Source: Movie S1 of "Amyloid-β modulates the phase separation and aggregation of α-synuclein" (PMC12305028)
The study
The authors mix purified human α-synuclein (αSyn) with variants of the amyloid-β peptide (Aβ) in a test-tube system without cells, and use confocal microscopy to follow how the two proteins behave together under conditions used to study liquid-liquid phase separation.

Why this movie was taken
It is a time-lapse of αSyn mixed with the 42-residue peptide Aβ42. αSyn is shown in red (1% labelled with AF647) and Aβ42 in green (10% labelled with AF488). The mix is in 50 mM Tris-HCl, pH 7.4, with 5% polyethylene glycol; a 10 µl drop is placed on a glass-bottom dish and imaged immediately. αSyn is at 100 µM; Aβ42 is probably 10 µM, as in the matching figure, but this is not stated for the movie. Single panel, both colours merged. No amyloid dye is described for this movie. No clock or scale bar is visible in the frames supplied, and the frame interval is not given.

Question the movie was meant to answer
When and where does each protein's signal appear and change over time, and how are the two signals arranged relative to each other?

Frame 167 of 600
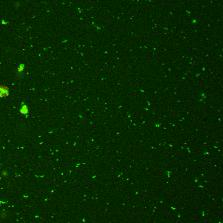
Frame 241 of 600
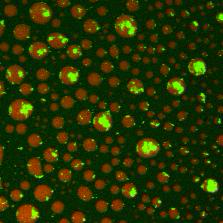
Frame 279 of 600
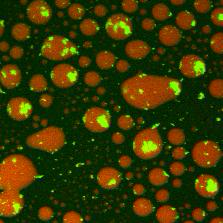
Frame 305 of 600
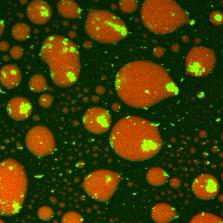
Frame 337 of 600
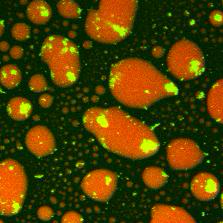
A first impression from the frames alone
Some compact Aβ42 clumps loosen into scattered puncta, arcs or streaks after αSyn surrounds them, while others stay compact. Seen: one clump is compact at frame 211, patchy within αSyn at 228–245, pushed to one side at 261 and a line of separate puncta along the merged body's rim at 278–295. The top clump goes from compact (211) to arc (261–279) to streak (295 onward). Large clumps in the central bodies stay compact in the same interval. Inference: the Aβ42 assemblies may differ in cohesion, from loose flocs of small aggregates that droplet flow or interfacial forces can pull apart to tightly bonded clusters. αSyn may also weaken contacts between aggregates without dissolving them. This qualifies the notes' statement that clumps neither disperse nor change, which holds mainly after frame 349.

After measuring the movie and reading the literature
Two amyloid-β clumps open or split inside α-synuclein droplets
Of nine solid amyloid-β clumps followed inside growing α-synuclein droplets, one opened from a blob into a streak, one small clump split into pieces, and seven kept their main body; why they differ is untested.

Aβ42 clumps settle onto the glass and sit inside growing αSyn droplets. The first reader saw some loosen while others stayed compact. Of nine clumps I tracked, one unfolds, one splits and seven keep their main body; the reader's third example fails.

The tests that would establish a cause come first. A z-stack and labelled clumps without αSyn do not exist here. The one test I could run, whether shape change clusters at droplet mergers, came out against that cause: for the top clump 27% of the opening falls in the 32% of frames near mergers (p 0.69), and for the splitting clump 66% of the loss of main share falls in 62% of frames (p 0.43).

What is seen: the top clump opens between frames 203 and 287 from a blob through a loop to an arc, then a streak. Its radius of gyration rises from 4.66 to 7.63 px while it stays essentially one piece and its signal rises 20%. At a strict threshold its bright area is constant while elongation goes from 1.5 to 2.3. This is unfolding, not dispersal. A smaller, dimmer clump breaks; its main piece falls to 47% of the signal, and one fragment remains isolated to the end. However, that clump also leaves focus, the puncta at frame 278 belong to another droplet, and the rim patch later regains signal. The bean-shaped body is five earlier clumps gathered by mergers. The seven others change main-body size by -2 to +24%, the largest after taking in a second clump; clipping could hide change within them.

In the other two movies, none of five clumps splits and one changes shape from loop to streak.

I still favour passive mechanical rearrangement of open flocs as the liquid grows, but at about 55%, with rotation, settling or focus at about 30%. Differences in cohesion and a weakening effect of αSyn are untested. Clumps already carry red signal when first in focus, so no state before αSyn is available.

The paper's Fig. 2E-H shows the splitting clump and Fig. 2C-D the opening one, without comment; its text says the aggregates are solid and move with the drops. Figs 3 and 7 and SI Figs S1 and S3 do not address it. Droplets deforming and fracturing fibre networks is known. What remains is a small, undescribed case: two of nine clumps in one movie.

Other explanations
1. Rotation, settling, flattening on the glass or focal change (about 30%). For: clumps descend from above (blur at f196, sharp at f200); the puncta clump defocuses and regains mass; gradual opening without merger timing fits slow settling or turning. Against: bright area of the top clump stays constant while it opens; a separated piece persists to f600. The deciding test, a z-stack, cannot be run.
2. αSyn weakens Aβ-Aβ contacts (about 8%). For: Rg follows droplet size (Spearman 0.99), but both simply rise with time. Against: three S2/S3 clumps in αSyn keep Rg within 6%. Needs labelled clumps without αSyn; none exists in the paper.
3. Addition of separate clumps by mergers: the right account of the bean-shaped body, the S3 central clump and part of the left-rim puncta; not of the top clump.
4. Clipping: can make the other clumps look falsely compact.
5. 'After αSyn surrounds them': not testable. Red is already 96-107 in four clumps at first focus, against 7-12 background; bleed-through is not excluded.

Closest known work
Nearest opened: PMC12305028 (source). Same clumps visible in Fig. 2; left over as new is only the description and measurement of 2 of 9.
PMC10539382 (opened by passages): oil droplets growing in agarose deform and fracture fibrils, capillarity against network strength. Same general principle; differs in a continuous gel and a non-wetting oil.
PMC13308056 (opened by passages, preprint): condensates bundle microtubules by capillary forces; the opposite outcome.
PMC12519046 (opened by passages): Aβ42 seeds αSyn aggregation, TEM clump morphology; no droplets, no breakup.
PMC6010524 (opened by passages): particle grains internalised by water drops; loose analogy.
PMC11997106, PMC12661020, PMC10697960, PMC12636018: search result only, not opened. I saw no report of Aβ clumps opening or splitting in αSyn droplets in ten searches.

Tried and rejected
Mergers as the driver: tested by circular shift. Top clump p 0.69; puncta clump p 0.16 (Rg) and 0.43 (main share). Of the other seven, the lowest values are br, p 0.05 (Rg) and 0.04 (main share), and c1, p 0.06 (Rg), where mergers also add separate pieces; main-fragment Rg p ranges 0.14-0.97. No correction for multiple tests.
Background taken relative to the droplet gave false signal growth; replaced.
Bean-shaped body as scattering: rejected. S3 central split: a merger.
Rg following droplet radius as evidence of swelling: confounded by time.
Aggregates outside drops as an αSyn-free control: the longest clear track, (155,124), has radius 2.69-2.79 px at f205-225 only; too small and brief.

